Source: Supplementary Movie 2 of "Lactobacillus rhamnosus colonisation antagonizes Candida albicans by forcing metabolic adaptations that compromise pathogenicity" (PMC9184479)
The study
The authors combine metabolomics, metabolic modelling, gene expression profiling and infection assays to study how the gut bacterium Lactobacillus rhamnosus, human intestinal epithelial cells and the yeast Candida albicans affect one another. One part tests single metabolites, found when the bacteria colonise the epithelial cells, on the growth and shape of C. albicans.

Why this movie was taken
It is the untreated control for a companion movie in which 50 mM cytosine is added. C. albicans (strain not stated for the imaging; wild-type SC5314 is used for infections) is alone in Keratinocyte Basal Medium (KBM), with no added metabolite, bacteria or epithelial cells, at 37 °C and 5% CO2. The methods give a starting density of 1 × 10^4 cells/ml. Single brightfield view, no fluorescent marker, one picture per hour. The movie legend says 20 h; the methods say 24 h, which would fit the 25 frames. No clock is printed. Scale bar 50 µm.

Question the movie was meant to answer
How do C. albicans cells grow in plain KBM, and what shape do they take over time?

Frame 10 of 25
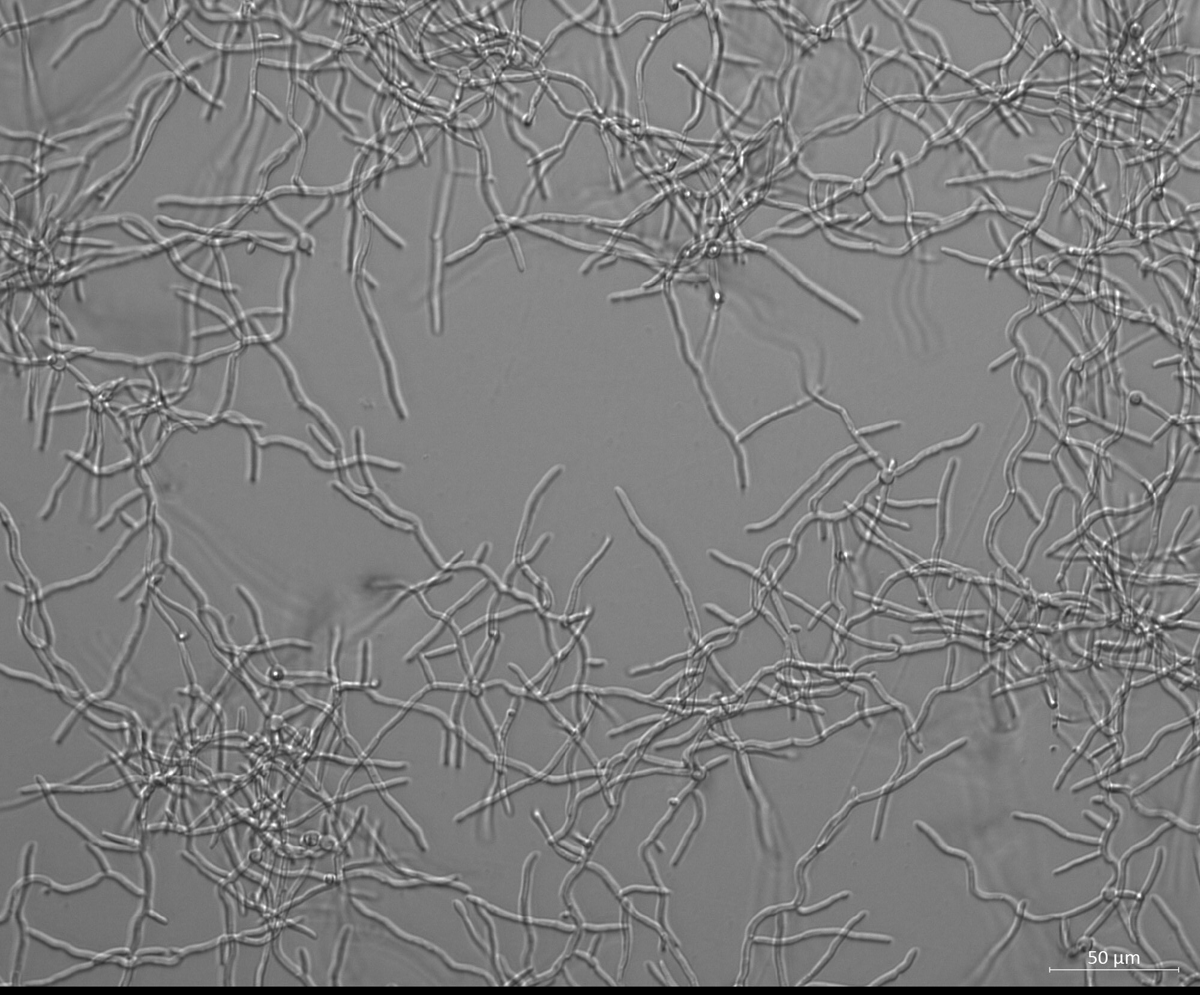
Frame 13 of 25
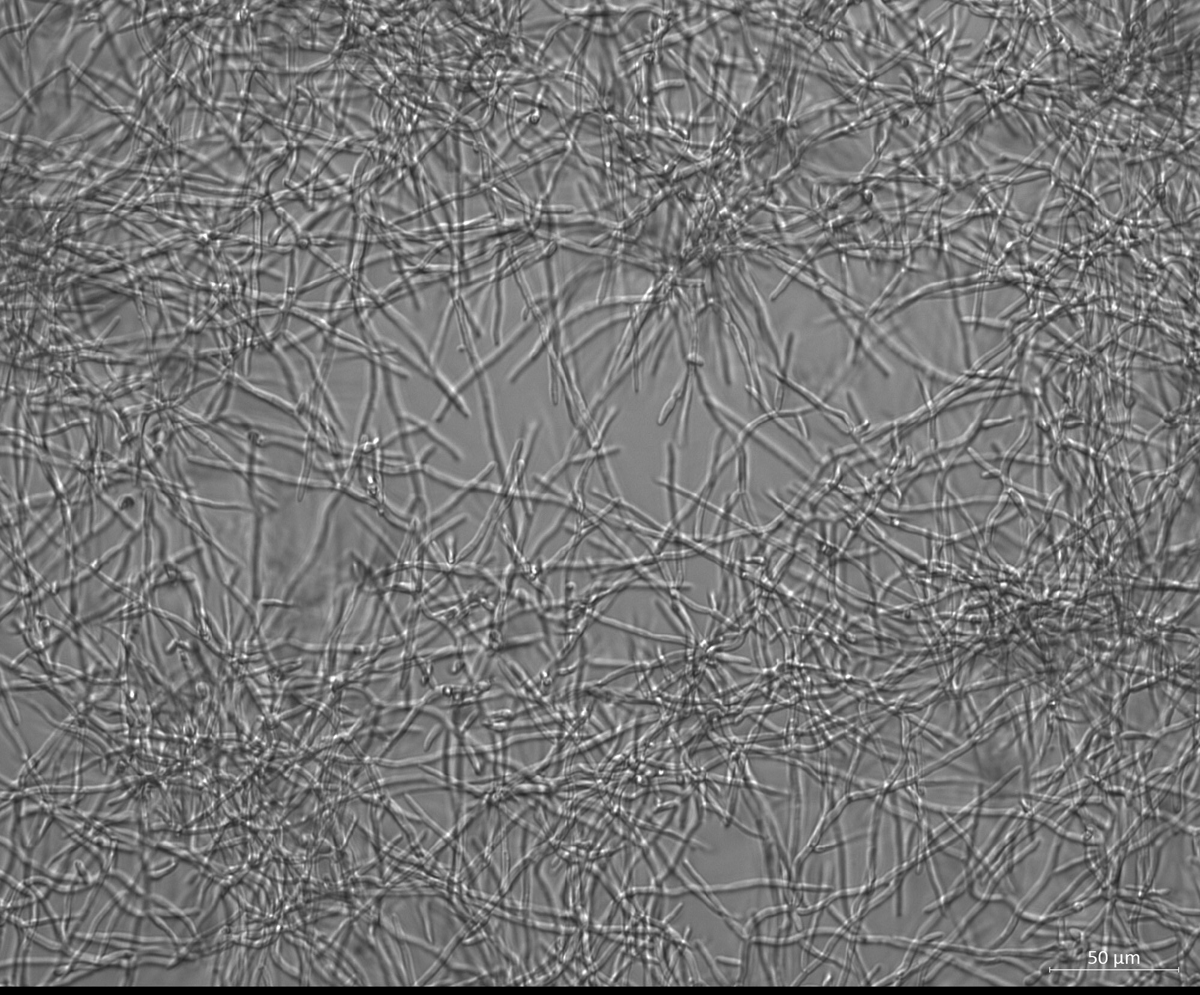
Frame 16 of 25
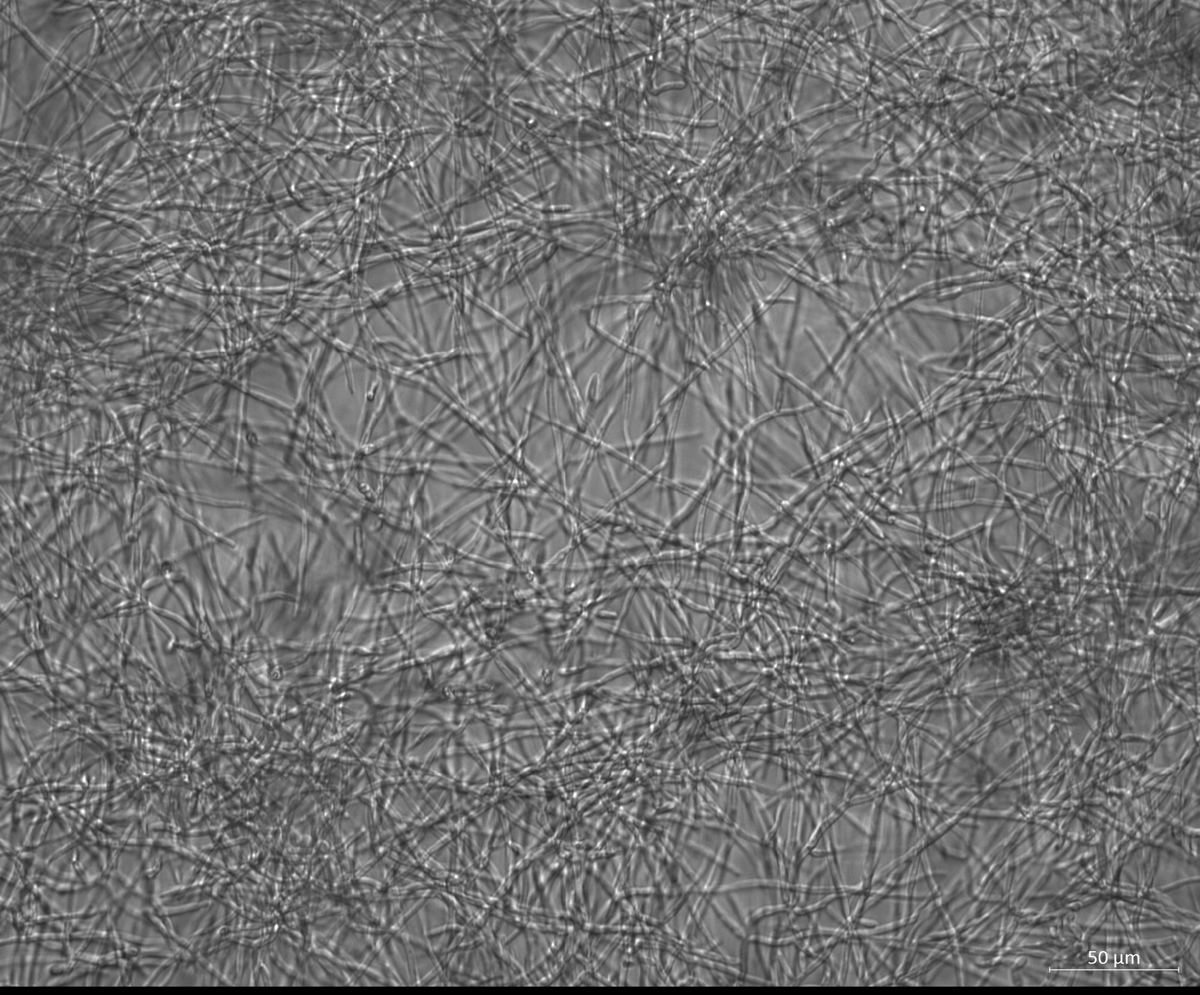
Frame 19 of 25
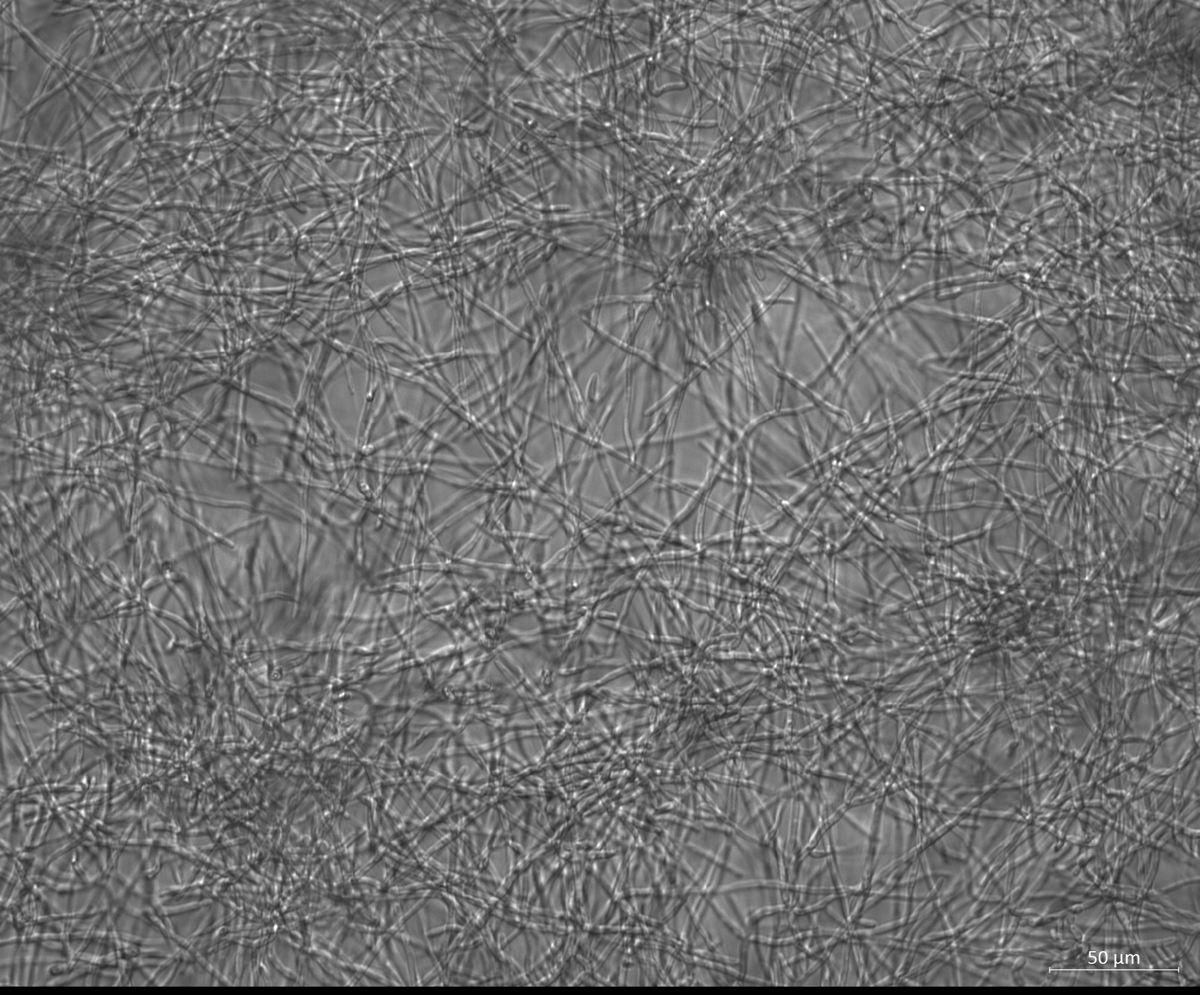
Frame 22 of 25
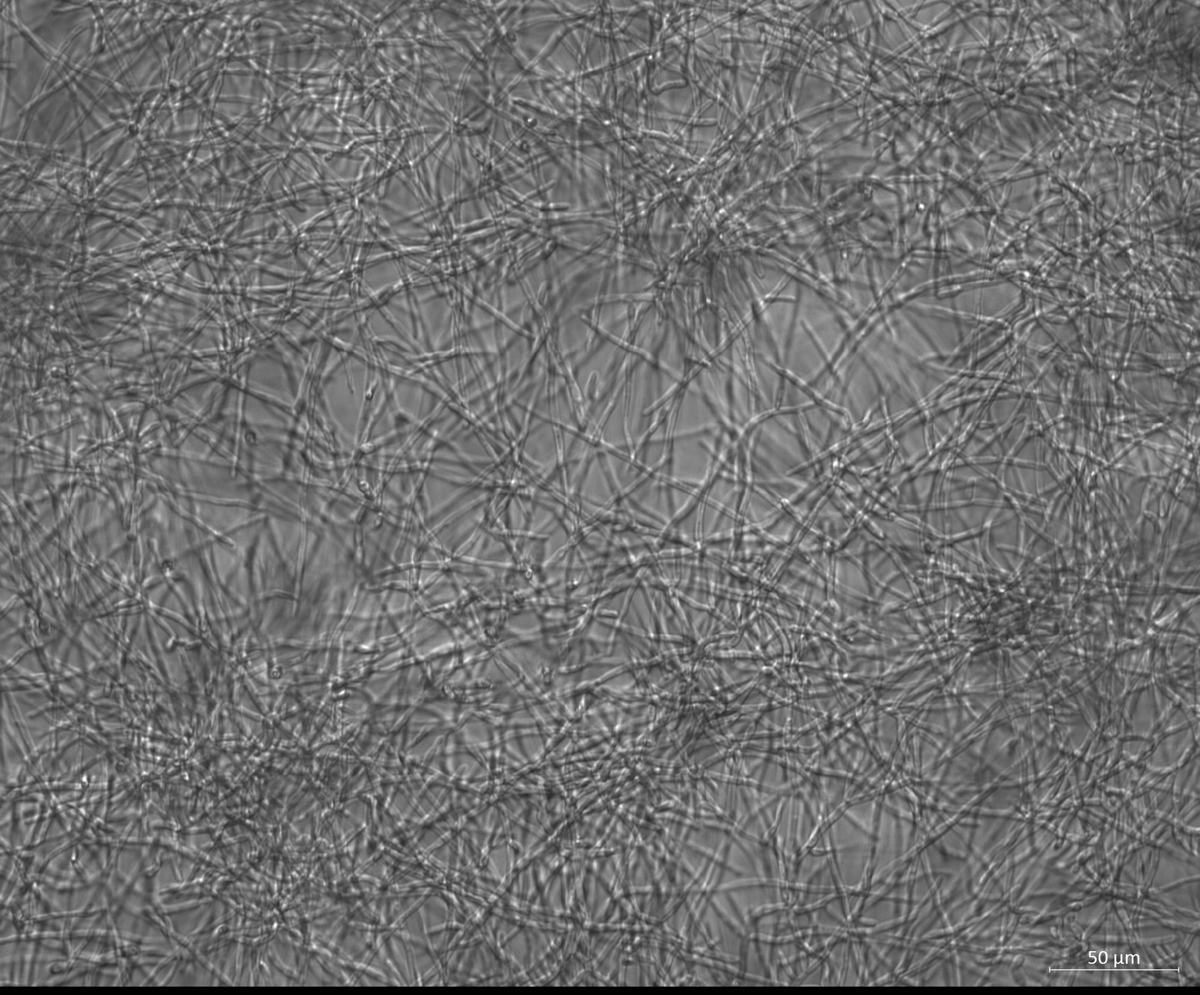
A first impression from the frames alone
Separate hyphal tips slow together over a few frames and stop, well before the field is filled. Seen: tips that advanced about 20–27 µm per frame up to frame 13 gain about 7–14 µm, then 3–6 µm, then almost nothing by frame 18. Gaps remain open to frame 25 and no branch can be followed. Inference: tips of different founders, crowded or not, share a limit such as a nutrient, oxygen, pH or a secreted factor. Local crowding explains this poorly. The background does not predict that KBM growth ends so early, and it matters for judging cytosine, because the last third of the control is a stationary culture.

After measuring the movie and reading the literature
Untreated hyphae stop together at about 15–17 hours
In the one untreated control movie, all nine late hyphal tips that could be followed, and all 48 patches of the picture, slowed and stopped within a few hours of each other at about hours 14 to 18, probably because the closed culture ran out of something, although no cause was tested.

Not testable here: why growth stops. There is one untreated movie and one cytosine movie, with no medium change, nutrient, oxygen or pH measurement. What follows separates what is seen from that inference.

Seen. Candida albicans alone in plain KBM grows as branching hyphae that cover most of the view. Two early tips in the central clearing advanced about 29–34 µm per frame. Of nine late tips that could be followed, nine slowed, and none gained more than about 3 µm in any step after frame 17; one late branch was still creeping at frame 19. All 48 patches of the picture fell to half their earlier change between frames 14.7 and 15.8, whether nearly empty or nearly covered at frame 10. The densest patches stopped about 0.2 frame earlier, not a significant trend. Frames are not repeated, and the still period lasts to frame 25.

So the observation is confirmed, and a limit shared across this field is well supported. Two parts of the first reading need narrowing. By frame 14 the view is largely covered in projection; only small gaps remain. And the early end of growth is not unexpected: the source paper's Fig. 7b shows C. albicans SN250 in KBM levelling off at about 15–16 h. The same laboratory reports 9 mM glucose in KBM, gone within 12 h in infected epithelial cultures.

Inferred. Ordinary stationary phase by nutrient exhaustion is the simplest account, with glucose the leading unproven candidate. Oxygen, pH or a self-made inhibitor would also act across a field this small and are not separated.

A caution for the companion movie. The paper says cytosine gives a complete halt of hyphal growth at about 8 h, followed by yeast growth. Yeast-like daughters do appear from about frames 10–11, and the 20 h endpoint in Fig. S4 is mostly yeast. But 11 of 11 long tips followed past frame 9 kept advancing, one after a slow step, and 2 of 2 followed late slowed at about frames 15–20. Even if the movie spans 20 h, frames 12–13 lie beyond 8 h. Tips in open areas were chosen, so this does not cover branches near founders. Whether both cultures stop for one reason remains open.

Left as new is little: tip-level detail of a plateau the paper already plots, and a narrow question about a stated time.

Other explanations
Oxygen limitation in a static well, about 10%. For: dense unstirred mat. Against (inference): a supply-limited culture should slow to steady growth rather than fall to almost nothing in 3–4 frames. Untested.

pH change, waste or a secreted self-inhibitor, about 10%. For: equally field-wide. Against: the same laboratory describes KBM as buffered and neutral in its infection model; known quorum signals favour yeast form rather than freezing tips (established knowledge). Untested.

Incubator or timing fault, about 3%. For: no log; the legend says 20 h, the methods 24 h. Against: Fig. 7b flattens at the same hour on another instrument; the cytosine movie still changes at frame 16 (0.45 against 0.09), though whether they ran together is not stated.

Local crowding or contact as main cause, <2%. Against: weak relation of stop time to coverage; tips stop in open space.

Focus loss, splicing or display artefact, <1%. Against: fixed, visible tips and non-identical frames to 25.

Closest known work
PMC9184479 (source, opened): Fig. 7b already plots the bulk plateau in KBM at about 15–16 h. Differs: SN250, plate reader, optical density. Left as new: only the picture-level detail that single tips stop together regardless of local coverage, in one movie.

PMC6765188 (opened in passages): same laboratory and medium; 9 mM glucose in KBM, consumed within 12 h of infection. Differs: epithelial cells present; no tip dynamics.

PMC13556258 (opened in passages): about 12 mM glucose in KBM; 24 h IncuCyte confluency of C. albicans hyphae in YPD and SD. Differs: mutant comparison; no synchronous tip arrest found in the passages read.

PMC12884456 (not opened, abstract only): live imaging of C. albicans hyphal growth arrest caused by antifungal drugs.

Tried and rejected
Local crowding as main cause (48 tiles, rho −0.26, p 0.07). Duplicate or spliced frames and drift. Skeleton length after frame 10 (overlap saturates it), so only frames 3–8 used. Mean brightness after frame 20 as evidence of yeast growth in cytosine: the control falls by about as much (1.4 against 1.3 grey levels), so not informative. Whether late yeast accumulation is division or settling could not be decided. The cyt1 path strip failed after frame 16 because the hypha moved sideways.

